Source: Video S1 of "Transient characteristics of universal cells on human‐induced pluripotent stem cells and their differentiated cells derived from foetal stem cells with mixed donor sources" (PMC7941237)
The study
The authors reprogram human amniotic fluid stem cells into induced pluripotent stem cells (hiPSCs) with Sendai virus vectors, without gene editing. The amniotic fluid comes from one donor or is mixed from 2 or 5 donors. They examine the hiPSCs and cells differentiated from them, including their HLA expression and response to mononuclear cells from other people.

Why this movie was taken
It belongs to the description of hiPSCs made from two mixed donors (mix-2) and put through a cardiomyocyte differentiation protocol on Matrigel-coated plates (CHIR99021, then the Wnt inhibitor IWR-1, in RPMI/B27 medium). By its label, no mononuclear cells were added; companion movies show the mix-5 line and cultures after mononuclear cell treatment. The file is labelled Video S1, but nothing printed in the frames confirms the line or treatment. Single panel, transmitted light, with no fluorescent marker described. Scale bar 100 µm. Day of differentiation, frame interval and playback speed are not stated.

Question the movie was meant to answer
What, if anything, do the differentiated cells do over time, where in the field, and with what timing?

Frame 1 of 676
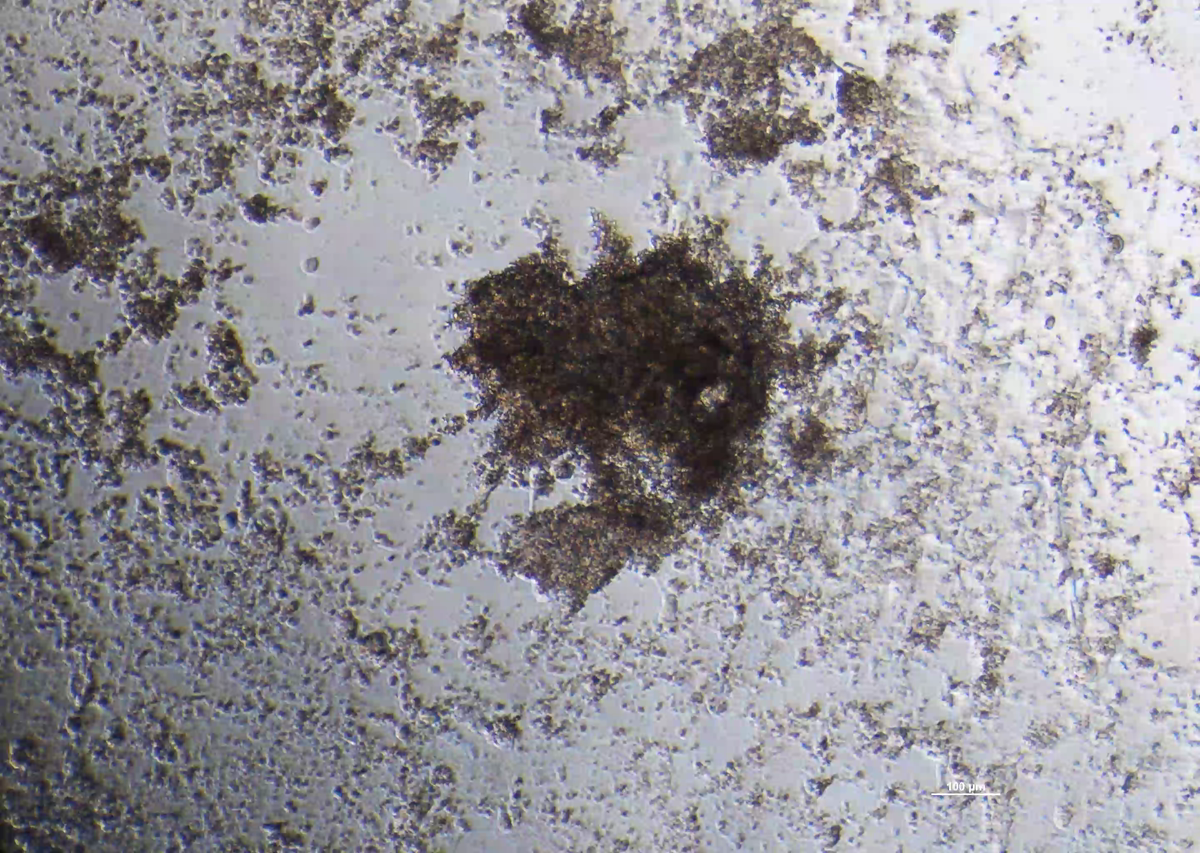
The culture holds human iPSCs taken through a cardiac protocol, and the question is whether they now behave as heart muscle. In this kind of protocol, CHIR99021 blocks GSK3 and raises Wnt signalling to push cells toward mesoderm, then IWR-1 stabilises Axin and lowers Wnt so that some mesoderm becomes cardiac. Immature cardiomyocytes usually fire on their own: membrane depolarisation admits calcium, the sarcoplasmic reticulum releases more, and sarcomeres shorten. Gap junctions pass the depolarisation between neighbours, so a connected patch contracts as one and tugs on its surroundings.

Here the cells have piled into a dense, multilayered aggregate roughly half a millimetre across, thick enough to block most of the transmitted light, with a small thinner spot inside and a looser lobe attached below. Smaller clumps and many rounded, granular bodies surround it, probably a mix of loosely attached, dying and dead cells, since cell loss is common in this protocol. Smooth, nearly bare areas border parts of the aggregate, while faint texture beside it may be a flatter attached layer. Without a marker, shape cannot identify cardiomyocytes, and one still frame cannot show beating. Rhythmic, repeated shortening would be the functional evidence; drift would move everything together without deforming the tissue.

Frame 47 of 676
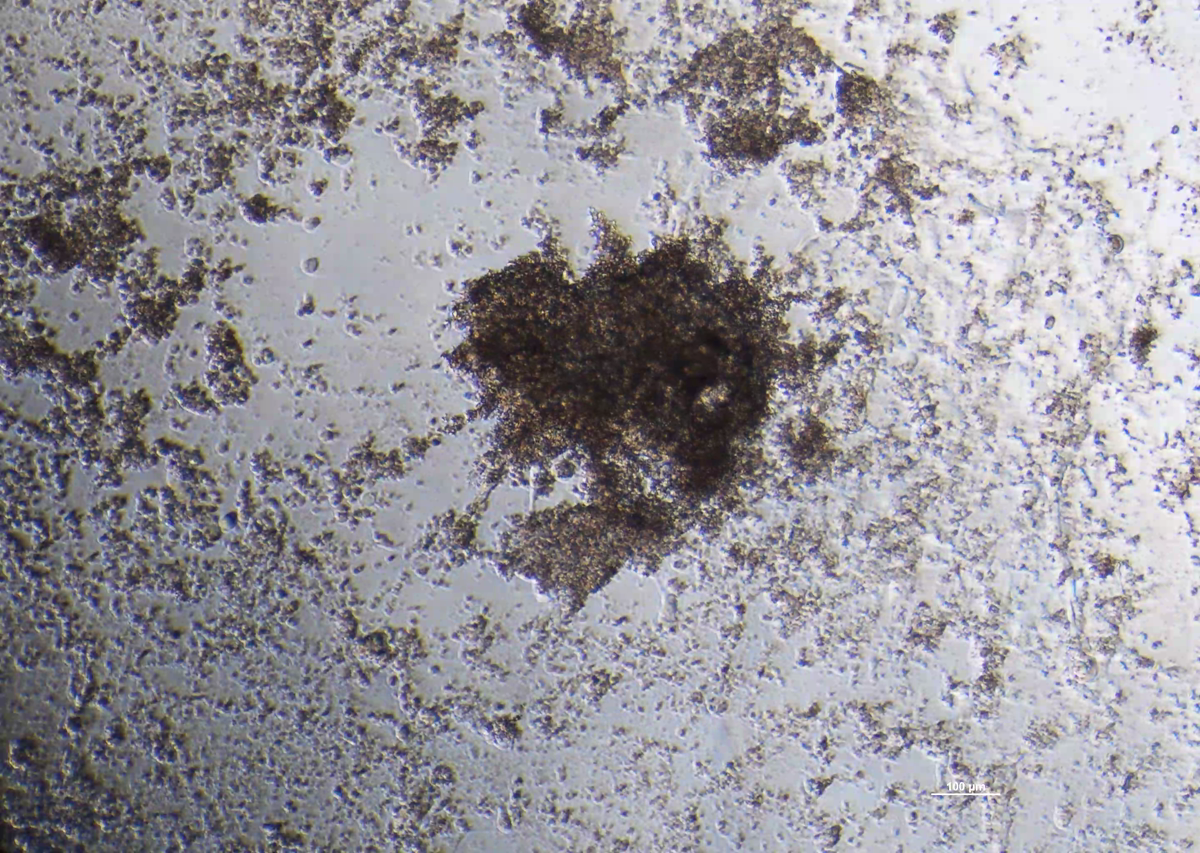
The aggregate rests for most of this interval and then begins to contract in its last few frames. Until about frame 43 its margins, lower lobe and surrounding clumps hold their places. By frame 47 the left-hand margin next to the strand has been drawn about 2 µm into the mass. The opposite margin has moved about as far the other way, and the lower lobe is being lifted toward it. Margins closing on each other from opposite sides mean that the tissue is shortening, because drift would carry them all in one direction. The satellite clump beside the mass does not move.

This is what coupled cardiomyocytes would do when calcium enters, the sarcoplasmic reticulum releases more, and sarcomeres shorten together against passive neighbours. A single onset cannot yet be called a beat. It needs to relax quickly and return, which would set it apart from slow actomyosin tightening. The movement is only a few micrometres, so it is easily overlooked in so dense a mass.

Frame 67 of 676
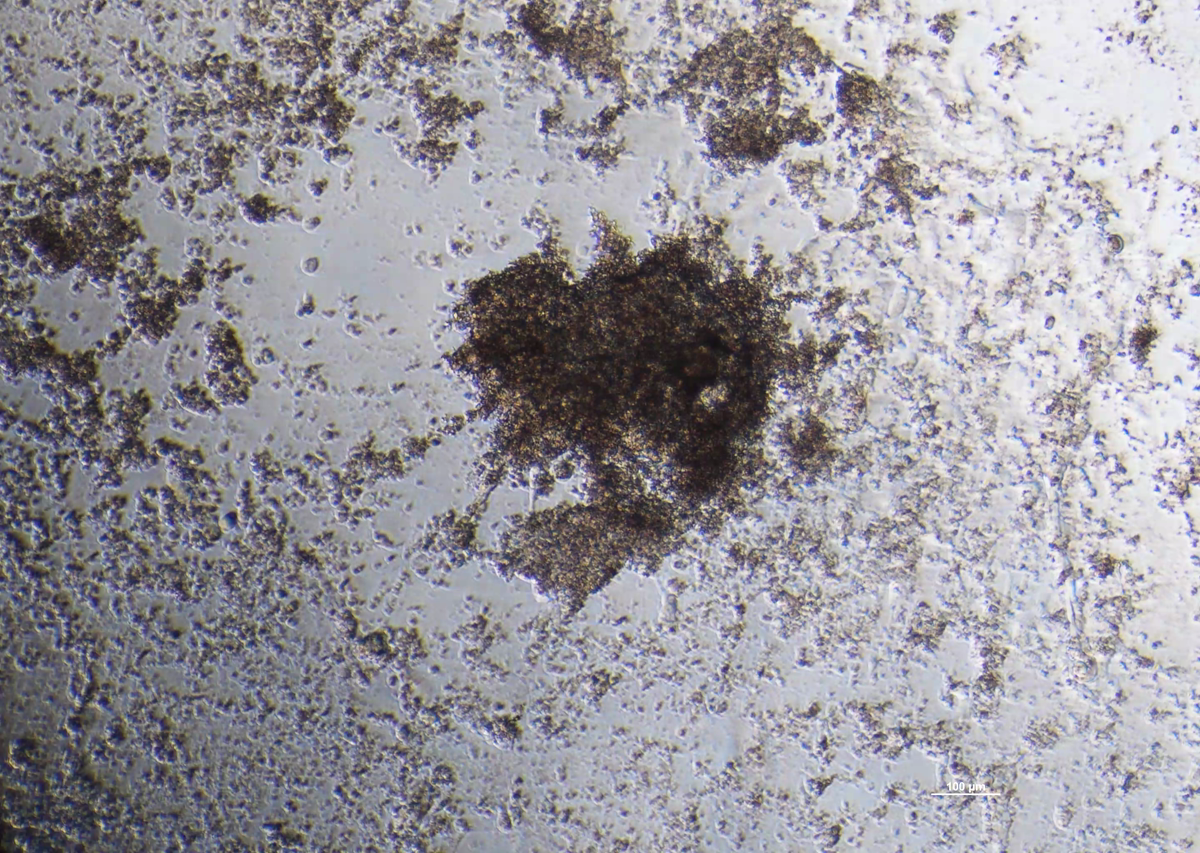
The aggregate completes a beat: it contracts as one tissue and relaxes again within about twenty frames. Shortening peaks near frames 49 to 51, when the margin beside the strand has been pulled about 8 µm inward. The marginal spikes, the opposite margin and the lower lobe also move inward, by roughly 3 to 5 µm. The inner thin spot narrows by about a third as tissue closes around it. Half of the movement is undone by about frame 55, and nearly all of it by frame 63.

The beat is not confined to the main mass. Two separate clumps beyond the spiky margin draw toward each other by about 5 µm, and a small isolated clump on the satellite side, past the level of the lobe, also shifts. None of them is simply dragged toward the aggregate, so they probably contain contractile cells of their own. The satellite clump and the loose rounded bodies stay put. Such fast, reversible shortening fits cardiomyocytes refilling and emptying their calcium stores, though no marker confirms their identity.

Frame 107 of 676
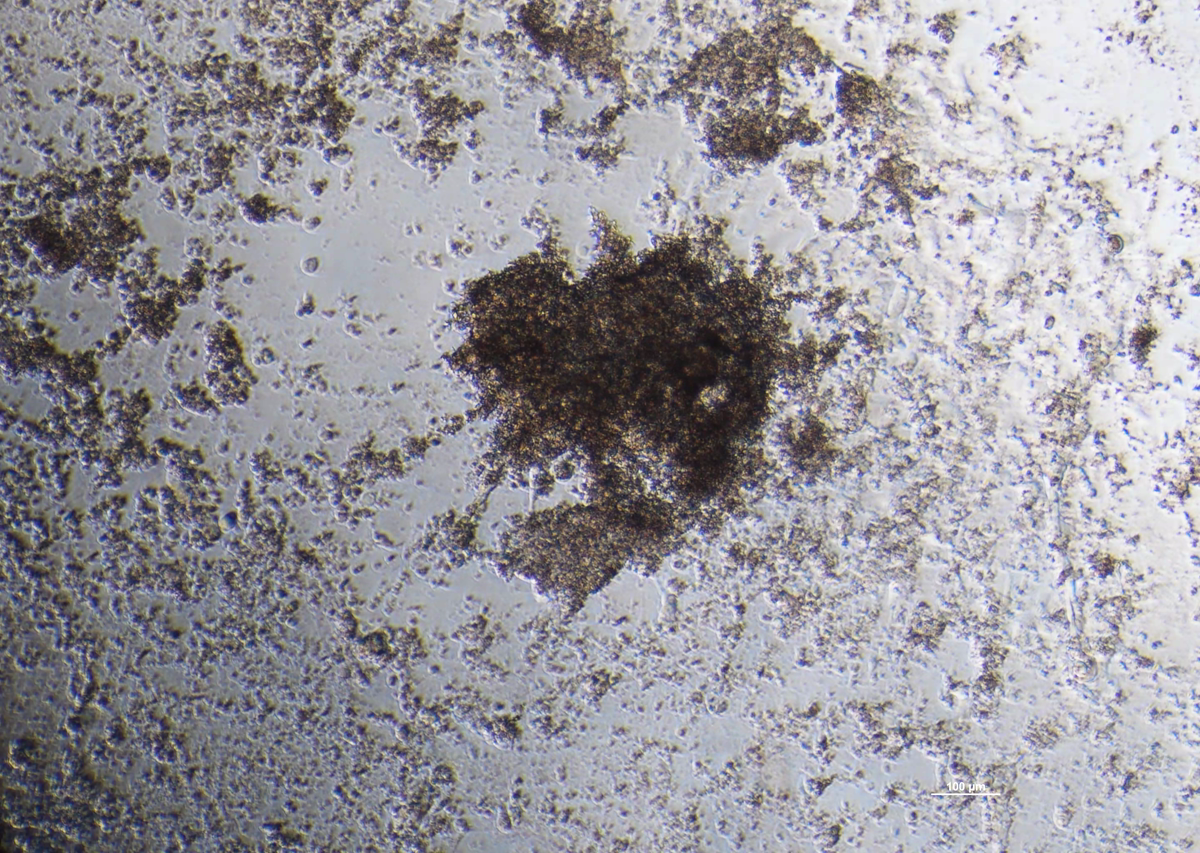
The aggregate rests between contractions. Its margins, the lower lobe and the outlying clumps that moved in the last beat settle by less than about 0.5 µm early on and then hold still until the end of the interval. The inner thin spot stays fully open.

This is the diastolic part of the cycle. In other cardiomyocytes, calcium has by now been pumped back into the sarcoplasmic reticulum or exchanged out of the cell, the sarcomeres are lengthened, and pacemaker currents slowly bring the membrane back toward threshold. The quiet phase is much longer than the contraction. That fits slow spontaneous firing: single iPSC-derived cardiomyocytes in one study beat at roughly 12 to 66 per minute and spent most of each cycle relaxed (PMC3984432). One beat does not make a rhythm, however, so what matters is whether the same movement returns.

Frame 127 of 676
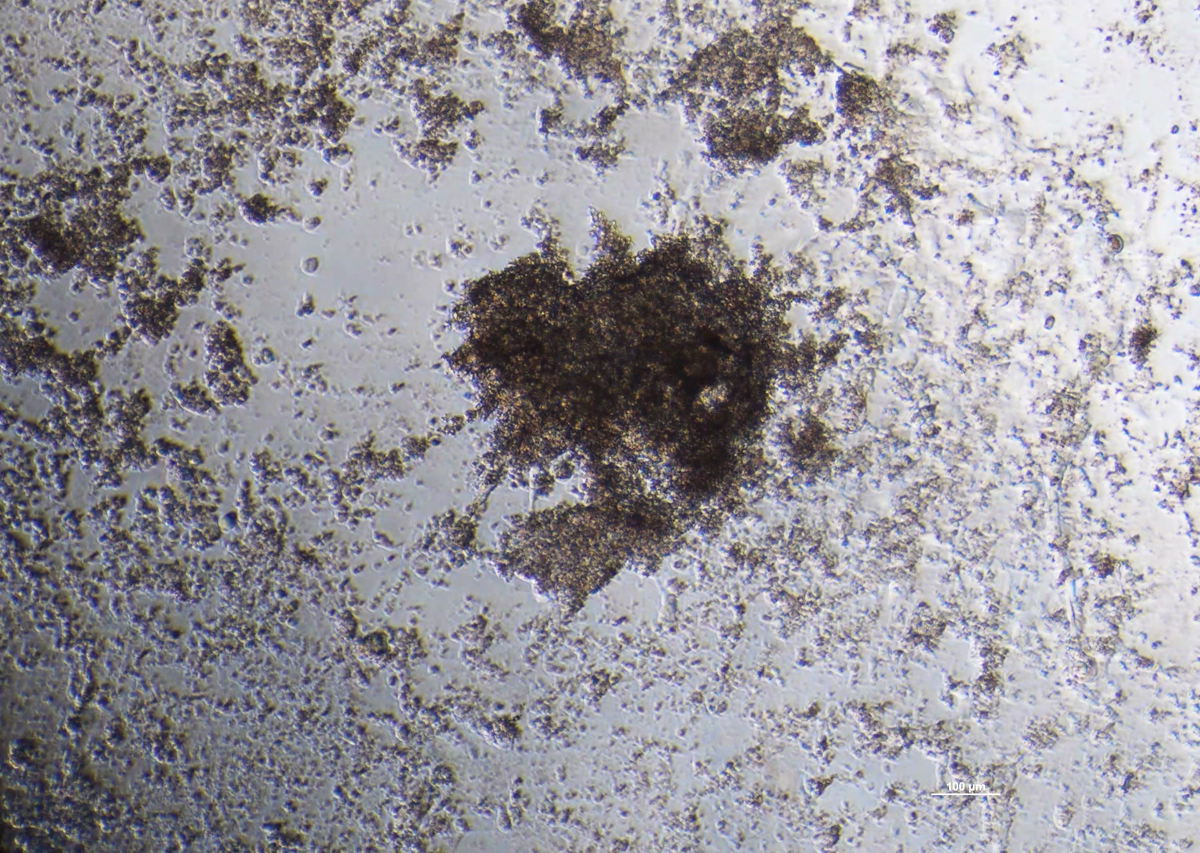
The aggregate beats a second time, about 60 frames after the first, with the same size and pattern. At frame 109 the margin beside the strand jumps inward; the shortening peaks at about 8 µm near frame 113 and is half undone by about frame 118. The opposite margin, the marginal spikes and the lower lobe again close toward the middle of the mass. The two clumps beyond the spiky margin again draw together, and the small isolated clump follows.

Repetition in the same places and directions is the functional evidence that was missing after one event, and it supports spontaneous cardiac contraction over an accidental knock to the dish. The satellite clump, only a short way from a moving margin, stays still, so the stage has not moved. Across the widest moving span the mass shortens by only about 3 percent. That fits contracting cells working against passive or firmly attached tissue.

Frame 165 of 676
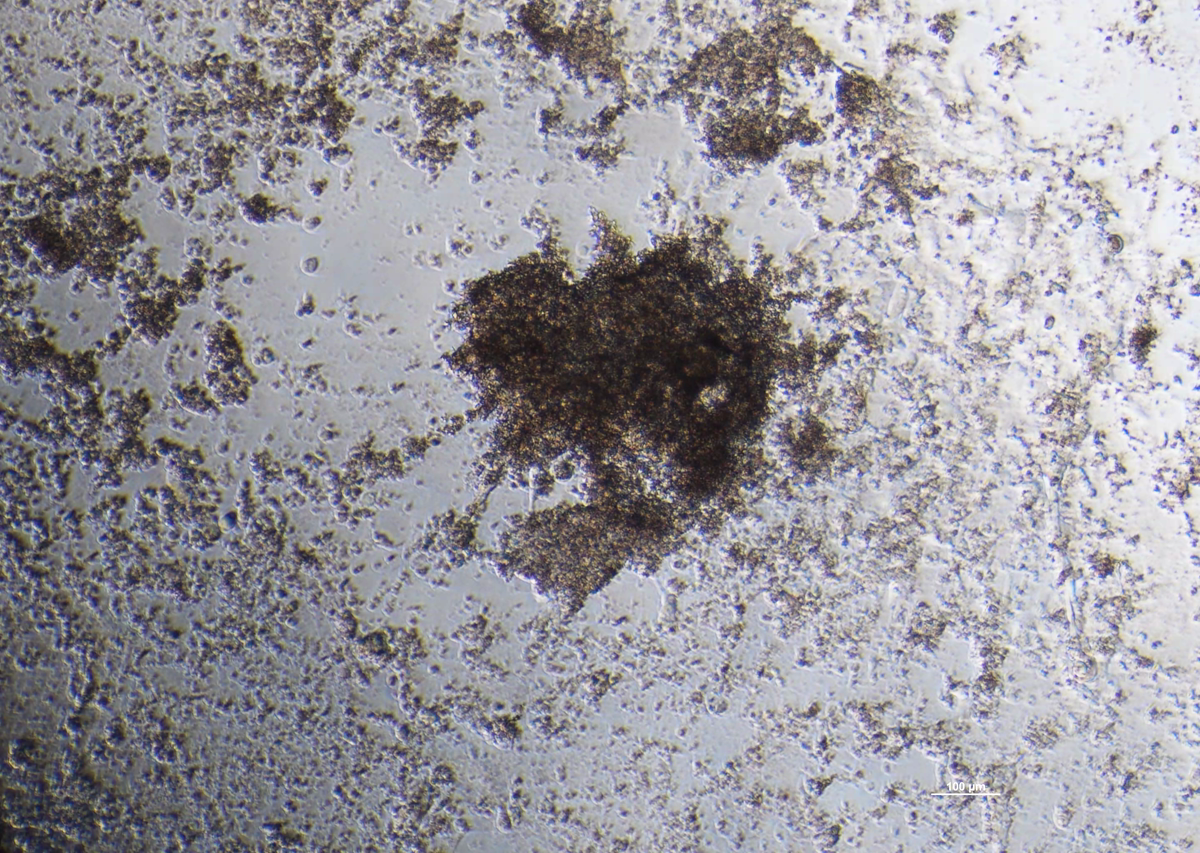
The aggregate rests again after its second beat. Its margins creep outward by the last half micrometre or so early in the interval and then stay still, and the inner thin spot remains open. No clump, in the main mass or outside it, twitches on its own.

The tissue returns to the position it held before it contracted, so each beat stores elastic strain that is released when the cells relax. In other cardiomyocytes the pump SERCA and the sodium-calcium exchanger lower calcium, crossbridges detach, and the protein titin and the surrounding matrix help restore length. Here the restoring force may also come from Matrigel attachments and the passive cells around the mass, but that is a guess. The pause again lasts longer than the contraction, as expected if the pacemaker's slow depolarisation, and not the speed of the muscle, sets the interval.

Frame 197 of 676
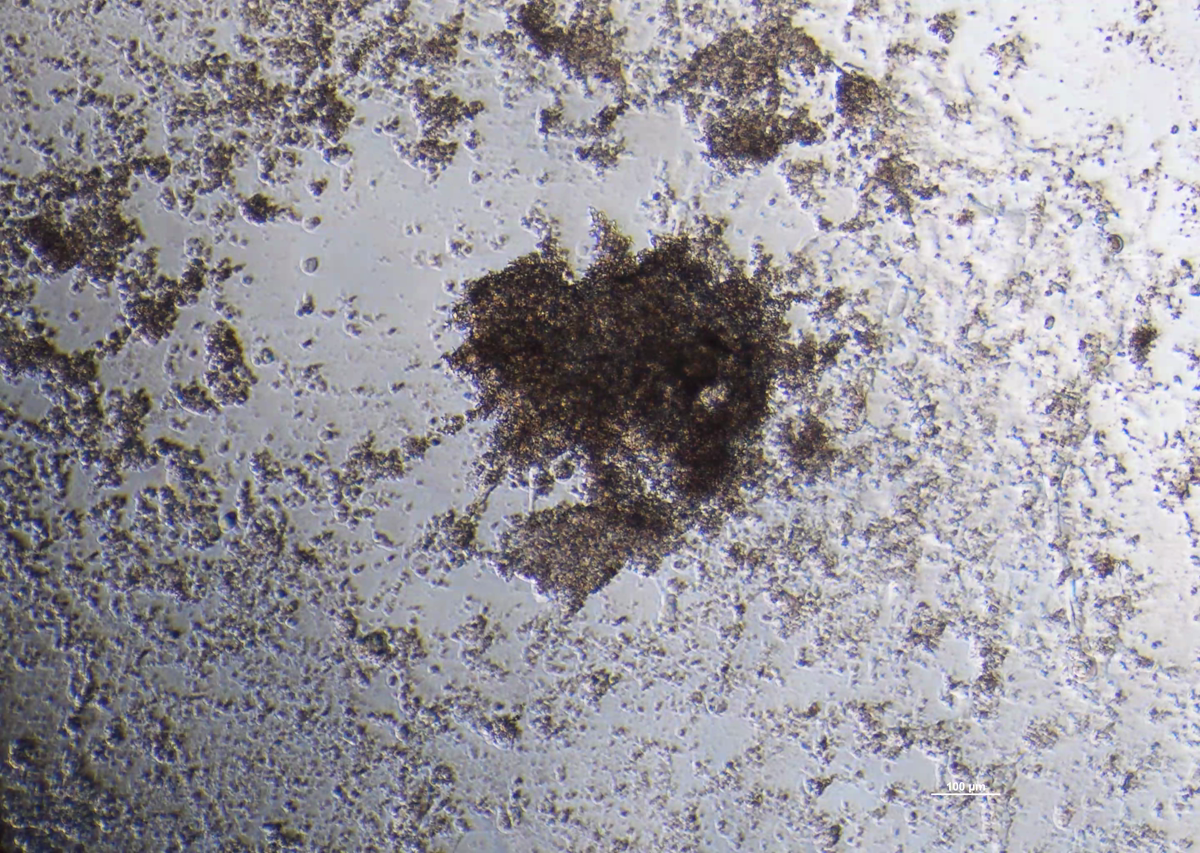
The aggregate beats a third time, about 59 frames after the second, and the contraction appears to reach its separate parts in order. At frame 167 the margins on the thin-spot side are already well drawn in. The margin beside the strand and the two clumps beyond the spiky edge reach half of their movement near frame 169, and the small isolated clump near frame 171. All are relaxing by about frame 179. The thin spot dims because tissue closes around it, in step with the rest of the mass.

A short, ordered delay is what a spreading depolarisation would produce, with gap junctions passing current between neighbouring cells and perhaps through a flatter layer that is hard to see. In other amniotic-fluid iPSC-derived cardiomyocytes, connexin 43 is present (PMC7177657). The delay is only a few frames and the outlying movements are small, so slow mechanical pull or video compression could account for part of it.

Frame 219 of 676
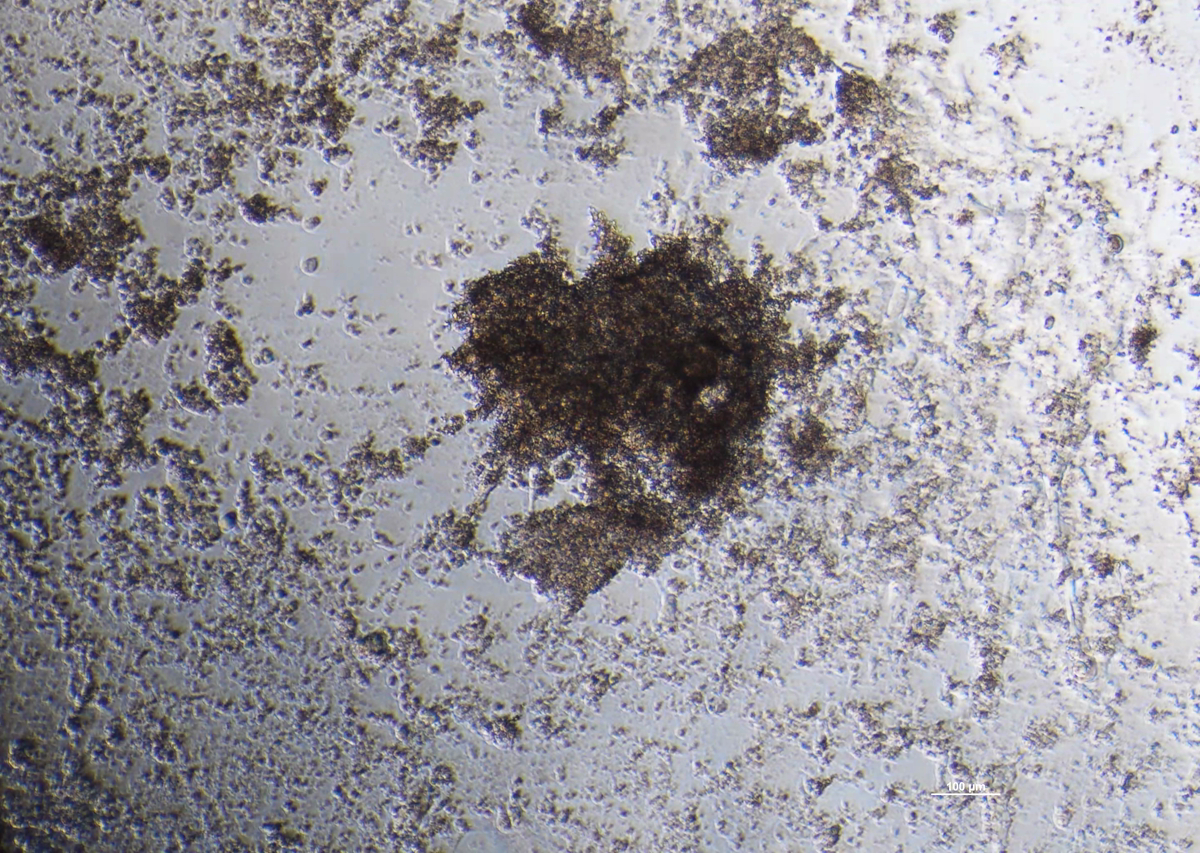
The aggregate is in its resting phase, with no movement above about a quarter of a micrometre. The margins, lower lobe and outlying clumps hold the positions they returned to after the last beat, and the thin spot stays open.

The satellite clump and the granular bodies beside the mass have not moved during rest or contraction so far, although the margin next to them is pulled in by several micrometres. They are therefore probably not attached firmly to the beating tissue, and may be loose, dead or non-cardiac cells lying on the dish. The functional tissue thus has an uneven boundary: a main mass, a lobe tied to it by strands, and a few outlying clumps that share its beat, set among material that does not respond. Stillness of the unresponsive cells does not show whether they are alive.

